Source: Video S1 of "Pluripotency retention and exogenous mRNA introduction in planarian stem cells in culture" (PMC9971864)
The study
The authors look for conditions that keep stem cells (neoblasts) of the planarian flatworm Schmidtea mediterranea alive and functional outside the animal, and for ways to deliver foreign mRNA into them.

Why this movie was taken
It is part of the test of how sorted cells behave in culture. The cells are X1(FS) cells, unstained and sorted by light scatter; only about a quarter are neoblasts. They sit on a poly-D-lysine-coated dish under 5% CO2; the medium is probably IPM (isotonic planarian medium), as in the related figure. Single grey transmitted-light panel, 20x objective, no fluorescent marker, so cell identity is not labelled. Frames are 5 min apart; the printed clock runs from -70 to 75 min, and what zero marks is not stated. The white scale bar is unlabelled; probably 10 µm, as in the related figure.

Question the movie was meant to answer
What do the isolated cells do over time in culture, and does their number, size or shape change?

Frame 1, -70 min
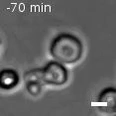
Neoblasts are the planarian's pluripotent stem cells and its only dividing somatic cells; in the animal they renew themselves and replace every differentiated cell type. Dissociation and sorting strip away the neighbours, matrix and signals that normally support them, so the experiment probes whether isolated cells stay intact, keep their shape and still proliferate. The scatter gate favours large, optically simple cells resembling the cycling, DNA-rich X1 fraction, but most sorted cells are not neoblasts, and nothing here labels identity.

The largest cell looks intact, with a smooth, continuous, nearly circular boundary and a darker centre within paler surroundings. That centre could be a nucleolus in a large nucleus, the nucleus itself, or gathered chromatin; rounding fits either a cell in suspension or one preparing to divide, and one frame cannot decide. If the bar is 10 µm, the cell is about 19 µm across. Neoblasts measure 5-10 µm in electron micrographs (PMC3552358), so either this cell is unusually large or the bar is shorter, perhaps 5 µm; relative sizes are safer than absolute ones. It touches a smaller, asymmetric cell that tapers away into a low extension, perhaps a protrusion or another attached cell, with a small round body beside it, possibly a cell fragment. A separate, highly refractile sphere lacks visible internal structure and may be a compact or dying cell. No division is evident yet.

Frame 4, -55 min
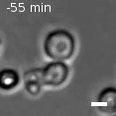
The smaller cell is reshaping on a scale of minutes, which probably reflects an active actomyosin cortex under its membrane. It flattens into a lens against its large neighbour by -65 min, then rounds up again by -55 min, while its tapered end and the small round body beside it stay put. That end is probably stuck to the coated dish.

The large cell stays in contact but shifts about 4 µm (if the bar is 10 µm), mostly in the last five minutes. The refractile sphere does not move, so this is not stage drift. A loosely attached, rounded cell could be carried by its neighbour's changing shape, though its own cortical activity may contribute: its side facing the neighbour flattens at -65 min and then rounds.

Its dark centre briefly looks elongated, then compact again, which fits rotation or focus as well as chromatin rearrangement. It shows no furrow or lasting elongation, so division remains undecided, and cell number is unchanged.

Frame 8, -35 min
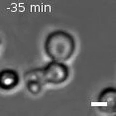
The large cell now shows cortical activity of its own. At -50 min it stretches into an egg shape with a small peak on the side facing away from its neighbour, and within five minutes it is round again. A push from the neighbour would not easily raise a peak there. A brief local weakening or contraction of the actomyosin cortex, letting the membrane bulge and then retract, is more likely, though five-minute sampling cannot separate a bleb from a short protrusion.

The smaller cell again flattens against its neighbour by -40 min, then by -35 min draws up into a narrower contact, while its tapered end stays anchored. This repeated, reversible reshaping suggests a living, contractile cell. A refractile patch persists inside it from -45 min, perhaps a vesicle or a locally thicker region.

The large cell's centre stretches with the cell and stays single. It neither enlarges nor furrows, so these shape changes are not evidence of division, and cell number is unchanged.

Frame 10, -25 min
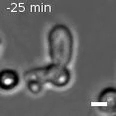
The large cell makes its strongest shape change so far, pulling itself from a sphere into a capsule within five minutes. At -30 min it is still round but has settled closer to its neighbour; by -25 min it is roughly 25 by 15 µm, if the bar is 10 µm. It narrows as it lengthens, which suggests redistributed volume rather than swelling. Its free end advances while its other end presses into the contact, so a tightening cortex around its sides, with relaxation at the ends, is a plausible cause.

Its dark centre stretches along the same axis but stays single, perhaps passively deformed. Elongation also precedes cleavage in many animal cells, but no furrow or separated chromatin is visible, and the earlier egg shape reversed. Division therefore remains open.

The smaller cell flattens under the contact, and its refractile patch moves to the side away from it and becomes more compact, probably displaced by the deformation. Cell number is unchanged.

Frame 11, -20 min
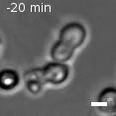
The large cell is probably starting cytokinesis: a waist now indents it from both sides, roughly across its long axis, where five minutes ago its flanks were nearly straight. In animal cells generally, an actomyosin ring tightens between separating chromosome sets to cut such a furrow. The waist is about 10-11 µm across, if the bar is 10 µm, down from about 15 µm, and the lobes are still broadly joined. The capsule at -25 min, left open earlier, now reads better as pre-cleavage elongation.

The single elongated dark centre is gone, leaving diffuse grey near the waist and a faint patch in the lobe nearer the neighbour. That fits chromatin separating, but two sets cannot be resolved. The lobes look unequal, perhaps through tilt or uneven cortical tension. A reversible constriction remains possible until the lobes part.

The dividing axis has swung about 30° around the contact. The smaller cell rounds up again, its tapered end still anchored, and the contact narrows.

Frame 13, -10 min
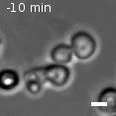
The large cell's furrow is still closing, so cytokinesis is now the best reading. If the bar is 10 µm, the waist narrows from 10-11 µm to about 7 µm by -15 min and 4-5 µm by -10 min, while the lobes round up. This steady progress, unlike the earlier reversible bulges, fits a contractile ring. A narrow bridge probably still joins the lobes, so membrane separation is not shown.

The lobes stay unequal, about 16 and 12 µm across, through the whole constriction, so an unequal partition fits better than a passing distortion; the pair's swing of roughly 35° lies within the image plane and cannot rule out tilt or a height difference. Treated as spheres, the lobes hold about 85% of the original cell's volume, roughly as expected for a cell partitioning itself. The larger lobe regains a compact dark centre, perhaps a re-forming nucleus or nucleolus; the smaller shows none clearly, so equal chromosome sharing is unproven. Unequal size alone does not show different fates.

The neighbour briefly peaks at the contact, then smooths, its tapered end still anchored.

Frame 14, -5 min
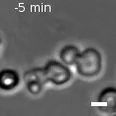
The two lobes are still linked. Cytokinesis appears to have reached its late phase, but separation is not shown. Their centres move closer, from about 14-15 to 13 µm if the bar is 10 µm, and the cleft no longer deepens cleanly. A short dark bar now spans it, with a broader contact beside it. The bar could be a compacted bridge, where a midbody forms in other animal cells, or folded membrane seen edge-on; the broader contact could be pressed membranes or remaining cytoplasmic continuity.

The larger lobe turns from round to boxy, so its cortex is still uneven in tension. The smaller looks slightly narrower, about 11 µm, which could reflect tilt or cytoplasm passing through an open bridge. Only the larger shows a faint dark centre, now more diffuse.

The pair swings roughly 40° as one unit, still touching the neighbour. That cell forms a shoulder and leans toward the pair, perhaps pulling or pushing it, while its tapered end stays anchored.

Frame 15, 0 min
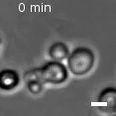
The large cell has now probably become two daughter cells. The dark bar and broad contact across the cleft are gone, and each lobe closes into its own smooth outline. If the bar is 10 µm, their centres move apart from about 13 to 15 µm, leaving them touching at most at a narrow point. The broad contact at -5 min was therefore probably mostly pressed membranes. A thin bridge could persist unseen, since in many animal cells the final cut (abscission) comes well after the furrow closes.

The larger daughter trades its boxy outline for a smooth oval, about 17 by 15 µm, so its cortex is smoother but not yet evenly tense all round. Its dark centre is compact again, perhaps a nucleolus in a re-forming nucleus. The smaller stays near 11 µm with no clear equivalent, so chromosome sharing remains unproven. That absence says little: in a companion movie of an equal division, one of two same-sized daughters also looks bright and centreless at this stage.

Both daughters shift toward the neighbour, the smaller one farther, so they no longer move as a rigid pair. The neighbour rounds again, its tapered end anchored.

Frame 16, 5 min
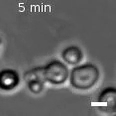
The two daughter cells stay distinct, which strengthens the case for completed cleavage, but they still travel together. Both swing about 35° around the neighbour, moving roughly 9 µm if the bar is 10 µm, while their centres stay about 15 µm apart. That suggests adhesion or an unresolved intercellular bridge; full abscission is not shown, and the loss of rigid pairing at 0 min was temporary. The neighbour's body shifts less than 1 µm, so it is unlikely to be carrying the pair. In a companion movie an unattached cell moves 7-16 µm in five minutes with nothing touching it, so the daughters' own cortical activity, or movement of the medium, could be enough.

The larger daughter flattens on the sides facing its sister and the neighbour and bulges away from them, so its rounding did not last. Either contact forces or uneven actomyosin tension could cause this, although a narrow gap still seems to separate it from the neighbour. Its dark centre stretches from about 3 to 5-6 µm, perhaps a deformed or turned nuclear structure; nothing indicates a second division. The smaller daughter stays round, about 11 µm across, still without a clear dark centre.

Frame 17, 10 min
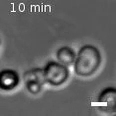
The sister cells stay linked as the pair swings back the way it came, so their motion is a rocking rather than a steady rolling. If the bar is 10 µm, the larger daughter moves about 10 µm back toward its place at 0 min and its gap to the neighbour widens clearly. The smaller moves about 4 µm and now sits between the two, and the sisters' axis turns back by about 45°. Their centres stay 14-15 µm apart and a faint dark junction spans their narrow contact, perhaps a residual bridge or simply pressed membranes; abscission remains unproven. The reversal argues against a steady flow pushing the pair. The neighbour's body barely shifts, so the daughters' own cortical activity, or irregular movement of the medium around weakly attached cells, fits better.

The larger daughter elongates to about 19 by 15 µm, yet its dark centre becomes compact again. The stretched centre at 5 min was therefore more likely turned or refocused than pulled by the cell's shape. The smaller daughter still shows no clear centre. The neighbour flattens beneath it and bulges at a shoulder, its tapered end anchored.

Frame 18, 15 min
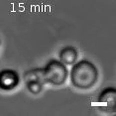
The larger daughter swings back around its sister, which acts as a pivot, so the pair keeps rocking and some link probably still holds it. If the bar is 10 µm, it travels about 9 µm and ends within about 1 µm of where it stood at 5 min, while the smaller daughter moves only about 2 µm; their axis turns by nearly 40°. Their centres sit slightly farther apart, about 15-16 µm, and the dark junction is no longer distinct. A thin bridge or an adhesive contact could remain, so abscission is still unproven.

The larger daughter relaxes from an oval to a near-sphere, about 16-17 µm across, as expected when cortical tension evens out. It approaches the neighbour again without clear contact. Its dark centre stays single and compact, and the smaller daughter still shows none.

The neighbour, still anchored, loses the clear edge between its body and the tapered end, now broadly joined. That favours the end being its own protrusion rather than another cell, though overlap could look similar.

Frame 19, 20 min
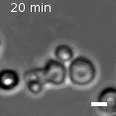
The sister cells are still travelling as a pair, but more slowly, so the large swings of the past 20 minutes may be dying down. If the bar is 10 µm, both shift about 3 µm in roughly the same direction, toward and over the anchored neighbour. Their axis turns less than 10° and their centres stay about 16 µm apart. The smaller daughter therefore no longer acts as a fixed pivot. Adhesion or a thin residual bridge could hold them, and abscission remains unproven.

The larger daughter loses its near-spherical outline again and flattens where it faces the neighbour, whose opposing side also flattens and draws back slightly. A narrow gap still seems to separate them, so cortical contraction in each cell is as plausible as pressing. The larger daughter's dark centre is fainter and slightly oval, within its earlier fluctuations, and the smaller shows none. Neither daughter swells, fragments or furrows, which fits intact cells after division.

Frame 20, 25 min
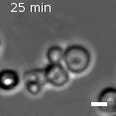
The sister cells swing again, so the slowing suggested at 20 min was only a pause, and the pair rocks back almost to the orientation it held at 10 min. If the bar is 10 µm, the larger daughter moves about 8 µm and the smaller 5-6 µm, and their axis turns roughly 35°. Their centres draw in from about 16 to 14 µm, and their edges now meet or nearly meet. Renewed adhesion or a shortening residual bridge could do this, as could tilt, so abscission remains unproven.

The larger daughter rounds up again, to about 16-17 µm, as the side that had flattened toward the neighbour relaxes. Its flattening was therefore another reversible cortical change. Its single dark centre looks broader and clearer, which could be nuclear reorganisation or just focus.

The smaller daughter now rests on the neighbour and lengthens slightly toward it, probably through adhesion. Beneath it the neighbour changes from blocky to teardrop-shaped, its tapered end still anchored, so it too keeps reshaping. No new division or cell loss is visible.

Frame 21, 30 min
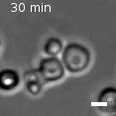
The neighbour is drawing its body toward its anchored end, probably by actomyosin contraction pulling against that attachment. If the bar is 10 µm, the body moves about 4 µm and the narrow link to the anchored end shortens and broadens. This strengthens the view that the end is the cell's own protrusion. A dark centre now stands out in the neighbour, perhaps its nucleus or nucleolus brought into focus, so that feature is not unique to the larger daughter.

The smaller daughter shifts about 5 µm away from the advancing neighbour, which may have pushed it. It rounds up to 10-11 µm and their contact narrows or opens, so its lengthening was reversible. The larger daughter moves less than 1 µm and flattens slightly on its inner side. The sisters' centres separate from about 14 to 16 µm, and a narrow gap reappears. That weakens the idea of a steadily shortening bridge, though a thin, slack one could remain. Cell number is unchanged.

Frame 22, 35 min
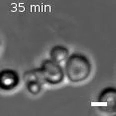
The sister cells close back onto the neighbour, so the loosening at 30 min was temporary. If the bar is 10 µm, both daughters move about 6 µm in similar directions. Their centres draw in from about 16 to 14-15 µm and their axis turns only about 10°. Moving together fits adhesion or a thin residual bridge, but a shared pull or flow would look similar, so abscission remains unproven.

The smaller daughter stretches toward the neighbour and their edges merge over a broad contact, probably through renewed adhesion, although overlap could hide a boundary; nothing shows fusion. The neighbour dents beneath it into a bean shape, and a refractile patch appears on the side away from the contact, as at -25 min. This again suggests that its contents shift when it deforms. Its dark centre blurs, perhaps for the same reason, and its tapered end stays anchored.

The larger daughter narrows slightly but keeps its single dark centre. No new division or cell loss is visible.

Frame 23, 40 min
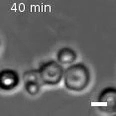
The smaller daughter peels off the neighbour and recovers a complete round outline, about 11 µm across if the bar is 10 µm. The merged edges at 35 min were therefore adhesion or overlap, not fusion. The sisters still move together: the smaller travels about 4 µm and the larger 6 µm, their axis turns nearly 30°, and their centres stay about 15 µm apart. Coordinated motion at near-constant spacing fits adhesion or a thin residual bridge. A pale gap lies between them and no strand is resolved, so abscission remains unproven.

The larger daughter now meets the neighbour along a short edge, its first clear contact with that cell since the division. Contacts among the three cells therefore seem weak and exchangeable. Relieved of its dent, the neighbour rounds up; its refractile patch disappears and its dark centre sharpens, which supports deformation or focus as the cause of both changes. The smaller daughter's bright interior could hide a nucleus. Cell number is unchanged.

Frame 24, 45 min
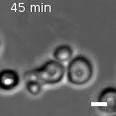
The larger daughter lets go of the neighbour again, so the contact made at 40 min lasted one interval at most and adhesion among these cells stays weak. If the bar is 10 µm, it moves about 4-5 µm while its sister shifts 2-3 µm along the neighbour's edge. Their axis turns about 20°, yet their centres stay 14-15 µm apart, which again fits adhesion or a residual bridge; no strand is resolved, so abscission remains unproven.

The larger daughter lengthens to about 18 by 15 µm and flattens beside the neighbour across a narrow gap, so its own cortex probably contributes. Its dark centre now looks like a small ring around a paler spot, perhaps a nucleolus seen in different focus rather than chromatin reorganising.

The neighbour becomes teardrop-shaped, broadly joined to its anchored end. Its refractile patch returns, now toward that end, although no daughter dents it; this weakens external denting as the patch's only cause. Cell number is unchanged.

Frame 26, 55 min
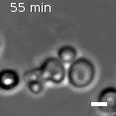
The sister cells have gone nearly quiet while the anchored neighbour does most of the reshaping, so contractile activity differs from cell to cell. If the bar is 10 µm, the smaller daughter shifts about 3 µm and the larger about 2 µm over ten minutes, mostly in the second half. Their axis turns less than 10° and their centres stay about 15 µm apart. Adhesion or a residual bridge still fits, but earlier pauses ended in new swings.

The neighbour narrows between its body and anchored end, and by 55 min a notch cuts into the side away from the smaller daughter. Local cortical contraction is a plausible cause, since no cell visibly presses there. A second refractile patch appears by 50 min and persists, perhaps a vesicle, a thicker lobe or an early bleb.

The larger daughter's flattened side smooths, though it stays oval. Its ringed centre becomes a single dark oval, which could be nuclear turning or focus; no furrow accompanies it. Cell number is unchanged.

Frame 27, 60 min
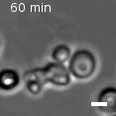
The quiet spell ends: the sister cells swing again as the anchored neighbour stretches out beneath them. If the bar is 10 µm, the larger daughter moves 5-6 µm and the smaller about 4 µm, and their axis turns roughly 25°. Their centres stay about 15 µm apart, which again fits adhesion or a residual bridge; no strand is resolved, so abscission remains unproven.

The neighbour lowers its side facing the smaller daughter and extends its free end about 3-4 µm, reaching or nearly reaching the larger daughter. Cortical contraction could squeeze cytoplasm toward that end and help push the pair, but five-minute sampling cannot show which cell moved first. Its notch opens into a shallower curve and the refractile patches fade or spread, so a temporary thick lobe explains the second patch better than a lasting vesicle.

The larger daughter stays about 18 by 16 µm; its dark centre is compact and faintly ringed again, as at 45 min. Cell number is unchanged.

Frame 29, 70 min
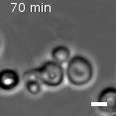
The anchored neighbour reverses the stretch seen at 60 min, so that extension was temporary. If the bar is 10 µm, its free end draws back about 4 µm, with the body already rounding by 65 min and compact by 70 min. Cortical contraction against its anchored end is the likely cause. The refractile patch near its free end fades as a dark, ringed centre comes into view, again tying both to deformation or focus.

The larger daughter travels about 4-5 µm around its sister, which shifts less than 1 µm against the neighbour and so acts as a pivot again. A gap opens between the larger daughter and the retreating neighbour, so direct pulling at that contact is unlikely. The sisters' axis turns only about 15° and their centres stay 15-16 µm apart, leaving abscission unproven.

The larger daughter flattens toward the neighbour and its centre becomes broad and irregular, probably turning or defocus; no furrow appears. Cell number is unchanged.

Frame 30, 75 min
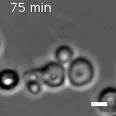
The cluster has gone nearly quiet again, with all three cells creeping the same way. If the bar is 10 µm, the neighbour's body advances about 1 µm away from its anchored end, the larger daughter about 1 µm and the smaller about 2 µm, while the nearby refractile sphere stays put. A slight relaxation of the neighbour could carry the daughters along, though flow would look similar. The sisters' axis turns only about 5° and their centres stay near 15 µm apart, so adhesion or a thin bridge still fits and abscission remains unproven.

The larger daughter keeps its oval outline, but its dark centre becomes compact again, supporting turning or defocus at 70 min rather than chromatin condensing.

Over the movie, one cell probably divided into two unequal daughters that stayed intact for about 75 min. This shows that an isolated cell can divide in culture; it does not show that this cell was a neoblast, or what the daughters become.

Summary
Isolated planarian cells have lost their tissue support but keep a working contractile cortex, probably actomyosin, and one appears to complete division. From -70 to -30 min the large cell stays mostly round, about 18-19 µm across if the bar is 10 µm, apart from brief distortions at -65 and -50 min. It elongates at -25 min, furrows at -20 min, and by -10 min its waist narrows to 4-5 µm, as expected of a contractile ring. By 0 min two unequal daughters have separate outlines, about 16 and 11 µm across.

The daughters then rock back and forth beside an anchored neighbour, reversing repeatedly within a sector of about 60°. Their centres stay roughly 14-16 µm apart, so adhesion or a residual bridge probably links them. The rocking slows: the larger daughter averages 6-7 µm per five minutes up to 40 min and 2-3 µm from then to 75 min. The larger rounds and flattens repeatedly; its dark centre, perhaps a nucleolus or nucleus, varies in clarity. The neighbour contracts and relaxes around an end that never lets go, without visibly dividing. No tracked cell swells or bursts.

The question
The movie answers partly. Number: one cell probably becomes two, shown by the round cell at -70 min, the furrow at -10 min and distinct daughters at 15, 40 and 75 min. Size: each daughter is smaller than its parent, and neither clearly grows afterwards. Shape: the parent goes from round to capsule to two lobes, and both the larger daughter and the neighbour keep reshaping. Absolute sizes are uncertain: neoblasts measure 5-10 µm in electron micrographs (PMC3552358), so the unlabelled bar may be nearer 5 µm.

Chromosome separation and the final membrane cut are not resolved. One event cannot give a division rate or long-term survival. Only about a quarter of the sorted cells are neoblasts. Division favours a neoblast, since these are the animal's only dividing somatic cells, but without a marker that remains an inference.

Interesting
1. The division is unequal: treated as spheres, the larger daughter has roughly three to four times the smaller's volume after separation. A companion movie shows a cell of similar size dividing into equal daughters, so unequal cleavage is not forced by the culture. Only the larger daughter shows a clear dark centre (-10, 15, 75 min), but equal companion daughters can also look bright and centreless, and in a DNA-stained companion division both daughters receive DNA; a missing nucleus is therefore not indicated. This could be regulated asymmetry or a misplaced furrow. In the animal, asymmetric and symmetric-renewal divisions are estimated to be about equally frequent (PMC12286600), but that is judged by fate markers, not size. Size difference: fairly sure; cause: unsure. Test with piwi-1 staining of both daughters across many divisions.

2. The sisters keep their spacing through large swings, while contacts with the neighbour come and go (the larger daughter touches it clearly only at 40 min). The companion's equal sisters also stay together to 75 min, at first with no third cell touching them, so the neighbour is not needed. A midbody bridge or stronger sister adhesion could explain this. Moderately sure of a link, not of its nature. Test with membrane and tubulin labels, or gentle flow.

3. The neighbour reshapes repeatedly around one anchored end. It may be a contractile differentiated cell, or a neoblast with a protrusion. Activity: fairly sure; identity: unknown. Test with blebbistatin, uncoated dishes and marker staining after filming.

